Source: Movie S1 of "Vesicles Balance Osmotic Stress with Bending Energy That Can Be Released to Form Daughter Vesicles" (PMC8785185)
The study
The authors make giant unilamellar vesicles, cell-free lipid bilayer shells, in pure water, add glucose outside to put them under osmotic stress, then exchange the outside solution back to pure water and watch the vesicles by confocal microscopy.

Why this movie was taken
It follows vesicles over time after the osmotic gradient was reversed. They are most likely made of DOPC, with about 0.5 mol % of the lipid labelled with Lissamine rhodamine B (red, marks membrane). Green is most likely Alexa488, a water-soluble dye added to the rinsing water, so it marks liquid coming from the outside. Vesicles float freely in a narrow flow channel and can drift through the focal plane. Single two-colour panel, 62 frames; the last is only partly scanned. Glucose level, frame interval and scale are not stated for this movie.

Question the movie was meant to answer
After the rinse, where are the labelled membranes and the dye, and how do the membrane structures move relative to one another over time?

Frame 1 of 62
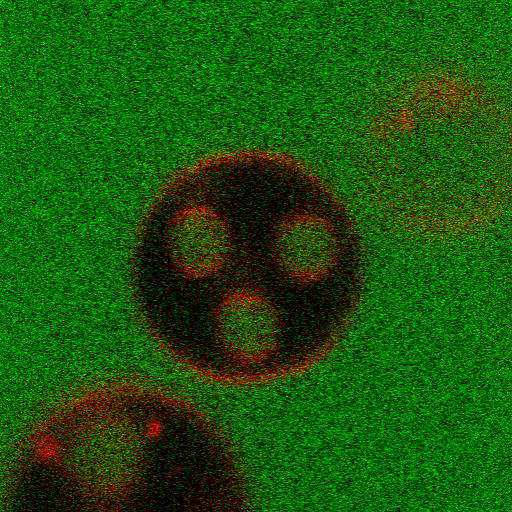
These are giant unilamellar vesicles, cell-free shells of a single lipid bilayer, probably DOPC with a little rhodamine-labelled lipid. Water crosses such a bilayer quickly, glucose far more slowly and Alexa488 hardly at all. In other work, outside sugar draws water out and leaves the vesicle with spare membrane that can fold inward. Returning the outside to water reverses the gradient, and the dye in that water shows where outside liquid ends up.

The system already has compartments inside compartments. The central mother vesicle is round and sealed enough to keep its main lumen nearly free of dye, yet it holds three similarly sized spheres, each bounded by labelled membrane and filled with dyed liquid. Outside liquid has therefore reached these daughters without flooding the lumen, as expected if the mother membrane folded inward around it. They are dimmer than the bath, perhaps through dilution or because out-of-focus dark lumen lowers their signal. Whether they are closed or still joined to the mother by thin necks cannot be seen in this plane.

The neighbouring vesicle also excludes dye, apart from one diffuse dyed compartment, and carries two compact lipid-rich spots, probably small buds or aggregates. A third vesicle lies mostly out of focus.

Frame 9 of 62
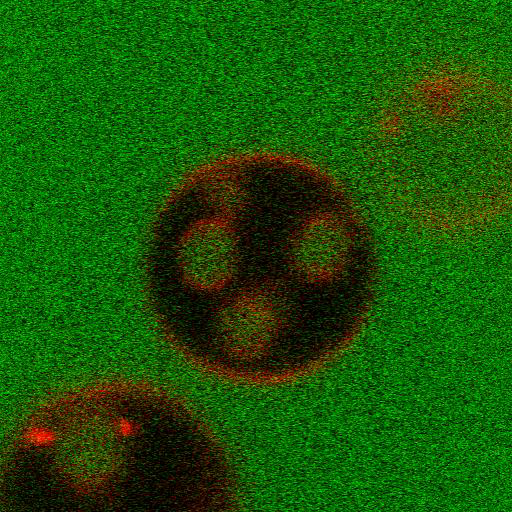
The daughters move within the mother's lumen as separate bodies, not as one rigid cluster. While the mother drifts a little away from its neighbour, the two daughters on one side draw closer together and the third roughly keeps its place beneath the mother membrane. The lowest daughter's rim blurs on its inner side, where a faint dyed haze appears: it may be shifting out of the focal plane, or another body may be coming into view beside it. This modest wandering fits thermal motion in a fluid lumen. It could still allow thin necks, since an attachment point can slide through a fluid bilayer.

A diffuse, lipid-rich patch carrying faint dye has appeared between one daughter and the mother membrane, probably another, smaller compartment entering focus; a connecting neck is not resolved.

In the neighbour, the dyed compartment and one lipid-rich spot shift relative to the outer membrane, and the two spots draw closer, so they too are mobile.

The mother's size is unchanged and its lumen still excludes dye: no swelling, bursting or leak is evident.

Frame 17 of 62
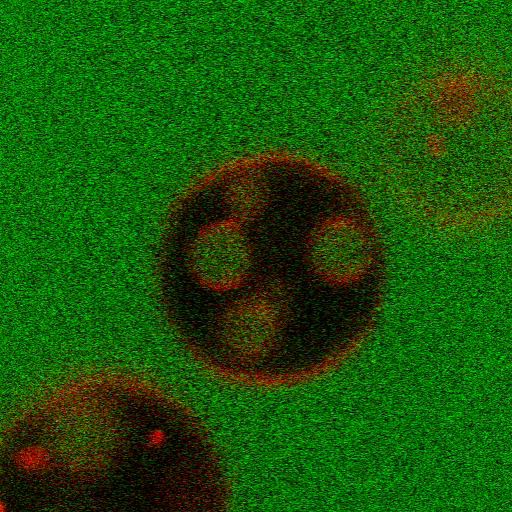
The internal compartments keep wandering separately while their host membranes stay intact. As the mother drifts farther from its neighbour, the lowest daughter lags behind while the daughter opposite edges outward toward the mother membrane, so the trio spreads slightly without any visible change in number or size.

The mother probably holds more than three compartments. The diffuse patch beside one daughter persists, with faint dye inside a lipid-rich haze, and a faint dyed companion shows more clearly against the inner side of the lowest daughter. That daughter's blur therefore comes at least partly from overlap with the companion.

In the neighbour, the two lipid-rich spots reverse their approach and separate. One leaves the edge of the dyed compartment for dark lumen, so it is not fixed there, and a third spot shows briefly deeper in the same vesicle. Such reversals suit thermal wandering, perhaps with weak flow, but do not rule out mobile tethers.

Both lumens remain dark, so their membranes still hold back the dye.

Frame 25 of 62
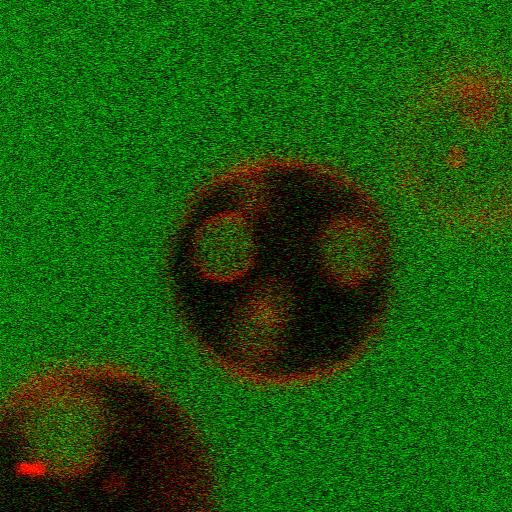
The daughters now move mostly in depth, each on its own. One daughter's membrane sharpens into a crisp ring as it first sinks slightly and then rises relative to the mother, while the opposite daughter keeps its place but its rim softens. Their different focus changes cannot come only from the whole mother drifting through the plane, so the daughters probably wander thermally in three dimensions.

The lowest daughter and its faint companion now blur into one lipid-rich haze, brightest between them. This fits two bodies overlapping at different depths and is not evidence of fusion. The small compartment near the mother membrane becomes better defined, then fades, again without a visible neck.

In the neighbour, the dyed compartment gains a clearer rim, supporting a membrane-bound compartment larger than the daughters. The lipid-rich spot beside it looks elongated and changes tilt, perhaps a turning aggregate or short tubule, though motion during the scan could stretch it.

Both lumens stay dark and the mother keeps its size, so the dye barrier holds.

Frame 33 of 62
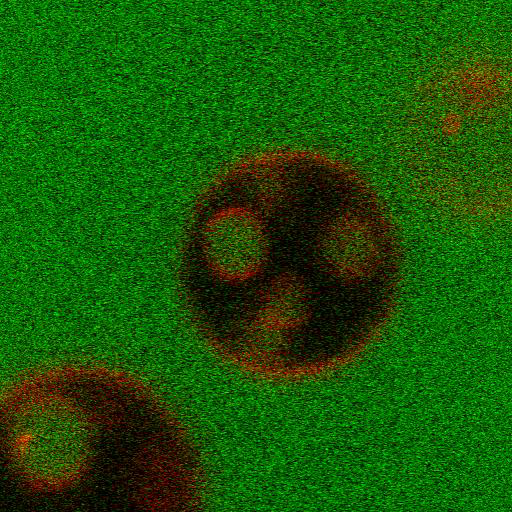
The companion of the lowest daughter comes into focus as a fourth dyed compartment, while the original lowest daughter edges outward toward the mother membrane and fades. Their shared haze thus separates into two lipid-bounded bodies, which supports overlap at different depths and argues against fusion. The daughter opposite the crisp-ringed one dims and loses its rim, while the crisp one barely changes, so each still moves independently in depth, probably by thermal motion. The small compartment under the mother membrane briefly shows dye inside a lipid rim, then fades; no neck is visible.

The mother's outline has narrowed by about 4% since the start while staying round. Outside water should favour swelling, so the section is probably moving off the mother's widest plane, which adds a shared focus change to the daughters' own movements.

In the neighbour, the bright lipid-rich body moves from beside the dyed compartment into its outline, dimming as it goes. It could be inside, on its membrane, or above or below it. It looks compact, then elongated and tilted, which fits a tumbling rod or short tubule better than scan stretching alone. The second, fainter spot rises beside the compartment and drops from view, probably out of focus.

Mother and neighbour drift farther apart, and neither lumen fills with dye, so their barriers still hold.

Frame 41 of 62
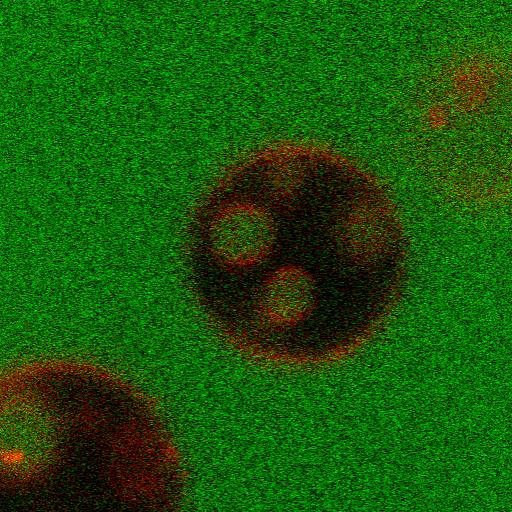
The fourth compartment, first seen as the lowest daughter's companion, now stands alone as a sealed-looking sphere: its lipid haze resolves within a few frames into a round membrane around dyed liquid. The original lowest daughter fades almost completely beneath it. With little sideways movement, this exchange is mainly motion in depth and further supports two overlapping compartments rather than fusion. The opposite daughter continues to blur and edges toward the mother membrane, whereas the formerly crispest one softens only slightly. Each probably still wanders thermally, with no neck resolved.

In the neighbour, the bright lipid-rich body switches repeatedly between tilted, compact and flat-lying while staying within the dyed compartment's outline. That suggests a short rod or tubule turning inside it or loosely held at its membrane, although something above or below remains possible. A lipid-rich spot also appears at the outer membrane, perhaps the earlier second spot returning. A broad lipid haze that has been strengthening on that side carries no dye beyond the dark lumen's level. The dyed compartment stayed clearly dyed when equally blurred, so the haze may be a compartment holding undyed liquid, though out-of-focus membrane remains possible.

Both main lumens still exclude dye, and the mother neither swells nor bursts; its outline narrows slightly further, as expected if the section keeps moving off its widest plane.

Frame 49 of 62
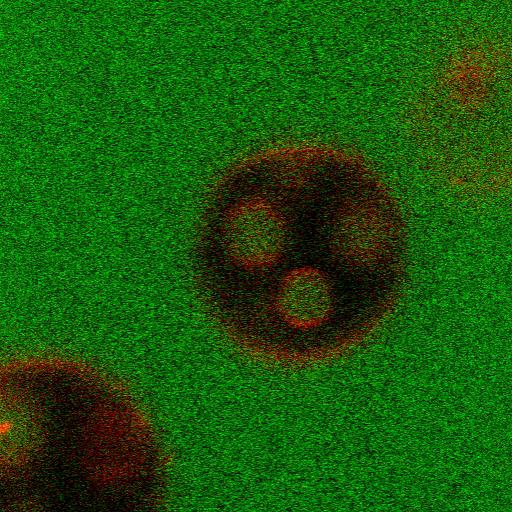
The mother is probably drifting in depth while its daughters keep moving independently inside it. The fourth compartment, now the lowest clear one, slides sideways beneath the other two and its membrane sharpens into the crispest ring, still enclosing dyed liquid. The formerly crisp daughter softens and shifts inward. The opposite one briefly regains a clearer rim, then blurs again; such reversals fit thermal wandering better than directed transport. The original lowest daughter and the small compartment under the mother membrane are barely visible, and no neck is resolved.

The mother's outline continues a gradual narrowing, now about 8% below its starting width, while its rim softens and broadens and its lumen stays dark. This fits a section moving off its widest plane better than water loss, since outside water should favour swelling. If so, the plane has moved within the mother by about a third of its radius, more than one daughter's radius. That shift can explain some of the focus changes, but not opposite ones in neighbouring daughters.

In the neighbour, which keeps separating from the mother, the bright lipid-rich body turns and moves from the lower part of the dyed compartment toward its middle, so it is not fixed there; both are now partly outside the recorded field. The broad lipid haze persists without obvious dye, making a chance passing patch less likely, but it could still be out-of-focus membrane or an undyed compartment.

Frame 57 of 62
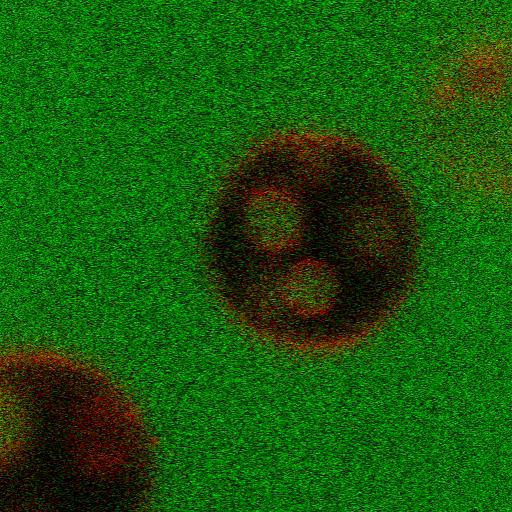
The daughters keep wandering at their own depths inside an intact mother. The daughter opposite the once-crispest one fades steadily until its membrane is barely distinguishable, although some dyed liquid still shows, so it is probably leaving the focal plane rather than emptying. The fourth compartment holds a sharp ring for most of the interval, then softens at the end as dyed lipid haze reappears along its outer side. That haze lies where the original lowest daughter was lost, so it is probably that daughter returning toward focus. The once-crispest daughter shifts slightly inward relative to the mother while its rim blurs. No neck or fusion is resolved.

The mother drifts but does not shrink further and its lumen stays dark, which supports focal drift over water loss for its earlier narrowing.

In the neighbour, the bright lipid-rich body disappears most simply because the drifting vesicle carries it out of the recorded field: it was already at the edge. The lipid haze persists without obvious dye. The out-of-focus third vesicle regains a compact lipid-rich patch beside its larger one, as it had earlier, so it too probably holds mobile internal or surface structures.

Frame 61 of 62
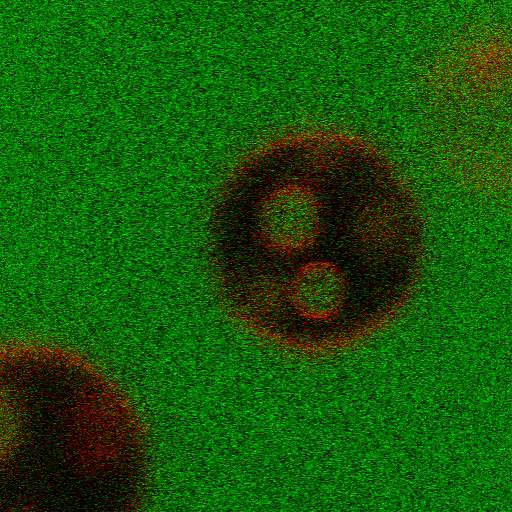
The daughters are still separate and mobile at the end, inside a mother that remains sealed to dye. The once-crispest daughter moves inward relative to the mother and its rim sharpens again. It comes closer to the fourth compartment, but their membranes stay about one daughter radius apart, with no contact or fusion seen. The fourth compartment also returns to a crisp ring around dyed liquid, while the haze beside it separates into a faint dyed body at the outer side. This is probably the original lowest daughter, still off the focal plane, and it supports overlap at different depths as the cause of the last blur. The opposite daughter stays faint, probably still out of focus.

Such independent motion fits thermal wandering in a fluid lumen, but thin mobile necks could still escape detection.

The neighbour drifts away with its dyed compartment and undyed lipid haze. The third vesicle's second patch fades, consistent with a mobile structure leaving focus. Neither the mother's nor the neighbour's main lumen fills with dye, so outside liquid remains confined to the inner compartments, with no visible swelling or bursting.

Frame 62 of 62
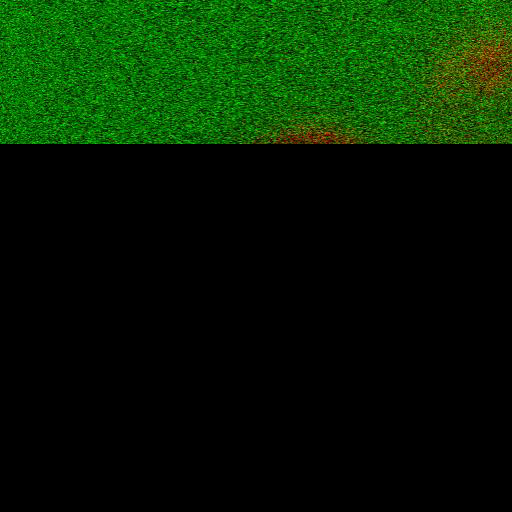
The scan stops just after reaching the mother's upper membrane, so it shows no new event inside the mother or the neighbour. The black remainder was never recorded and does not mean that dye or vesicles disappeared.

The mother is still there: the top of its lipid-labelled membrane appears about where it was one frame earlier, with dyed bath above it, which argues against a sudden collapse or large displacement. Whether its lumen still excludes dye, or whether the daughters have moved, cannot be judged from this sliver. In the out-of-focus third vesicle, the lipid-rich patch persists and looks slightly shifted, no more than drift or focus would explain.

The evidence for the daughters therefore ends with the previous frame, where they were still separate, dye-filled and mobile inside a dye-excluding mother. Whether they are fully detached or held by thin, mobile necks remains open.

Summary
A lipid bilayer passes water quickly but holds back sugar and dye, so outside glucose should draw water out and leave spare membrane that can fold inward around outside liquid. That folding was probably complete before recording. At frame 1 the round mother vesicle already holds three membrane-bound daughters filled with dyed liquid, in a lumen nearly free of dye. At least two more dyed compartments come into view by about frame 9: a small one under the mother membrane and a companion beside the lowest daughter.

Through frame 61 these compartments wander separately, sideways and in depth. One daughter dims from about frame 33 and is barely resolved by frame 57. The lowest original daughter overlaps its companion around frame 25, then fades by about frame 41 and faintly returns from about frame 57. The companion takes its place as the clear lower ring, crispest by frame 49. No compartments are seen to fuse. The mother drifts away from its neighbour and narrows gradually, by about 8% between frames 1 and 49, probably as the section leaves its widest plane. The neighbour also excludes dye around mobile inner structures. No swelling, bursting or leak is visible. Frame 62 is cut off and shows nothing inside. Frame interval is unknown, so speeds cannot be given.

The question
The movie answers this partly. Location is clear: labelled membrane bounds the mother and the daughters, while dye fills the bath and daughters but not the main lumen (frames 1, 17, 41, 57). Relative motion is also clear: the daughters change spacing and focus independently (frames 1 to 17, 33 to 41, 49 to 61), which rules out a rigid cluster and fits thermal wandering in a fluid lumen. Drift of the whole mother in depth probably adds to the focus changes, but cannot sharpen one daughter and move it past another.

Two points stay open. The dye was inside from frame 1, so neither its entry nor daughter formation was seen. If the dye came only with the rinse, the daughters closed during or after it. No neck is resolved, but a thin one could slide within the fluid membrane, so this movie favours free daughters without proving them. Other work supports that reading: a later account of glucose-and-rinse experiments on DOPC vesicles in pure water describes fully disconnected daughters filled with outside liquid [PMC10058475]. In a related osmotic cycle, a bleached inner bud showed little or no recovery of its membrane label, evidence of complete fission [PMC10859933].

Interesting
1. The three main daughters are alike in size, each about a quarter of the mother's diameter, and the fourth is about 15% smaller than they are. A ratio of about one fifth [PMC10058475], and bud sizes largely independent of the gradient [PMC10859933], have been reported elsewhere. Membrane tension, spontaneous curvature or the glucose step might set a preferred size. Confidence is low: four daughters in one mother, seen in single sections. Measure many daughters in z-stacks across glucose levels and mother sizes.

2. The in-focus daughters stay at about 70% of the bath's displayed dye signal without clear filling or emptying, which could mean trapped, diluted liquid or merely out-of-focus dark lumen. The neighbour's larger dyed compartment reads about 80%, as blur would predict. In the paper's second movie an inner compartment is brighter than its bath, so at least some compartments need not match the liquid outside. The cause here is not settled. Bleach the dye in one daughter: recovery would indicate an open neck, no recovery a sealed compartment. Calibrating with vesicles of known dye content would test dilution.

3. In the neighbour, a lipid haze without dye (from about frame 17, clearest in frames 41 to 61) lies beside a dyed compartment. The dyed compartment still showed dye when equally blurred, so defocus of a dyed body does not explain it. It might have sealed before the dyed rinse, or be out-of-focus membrane. Confidence is low to moderate. Use z-stacks, and put a second dye in the glucose solution to date when each compartment closed.

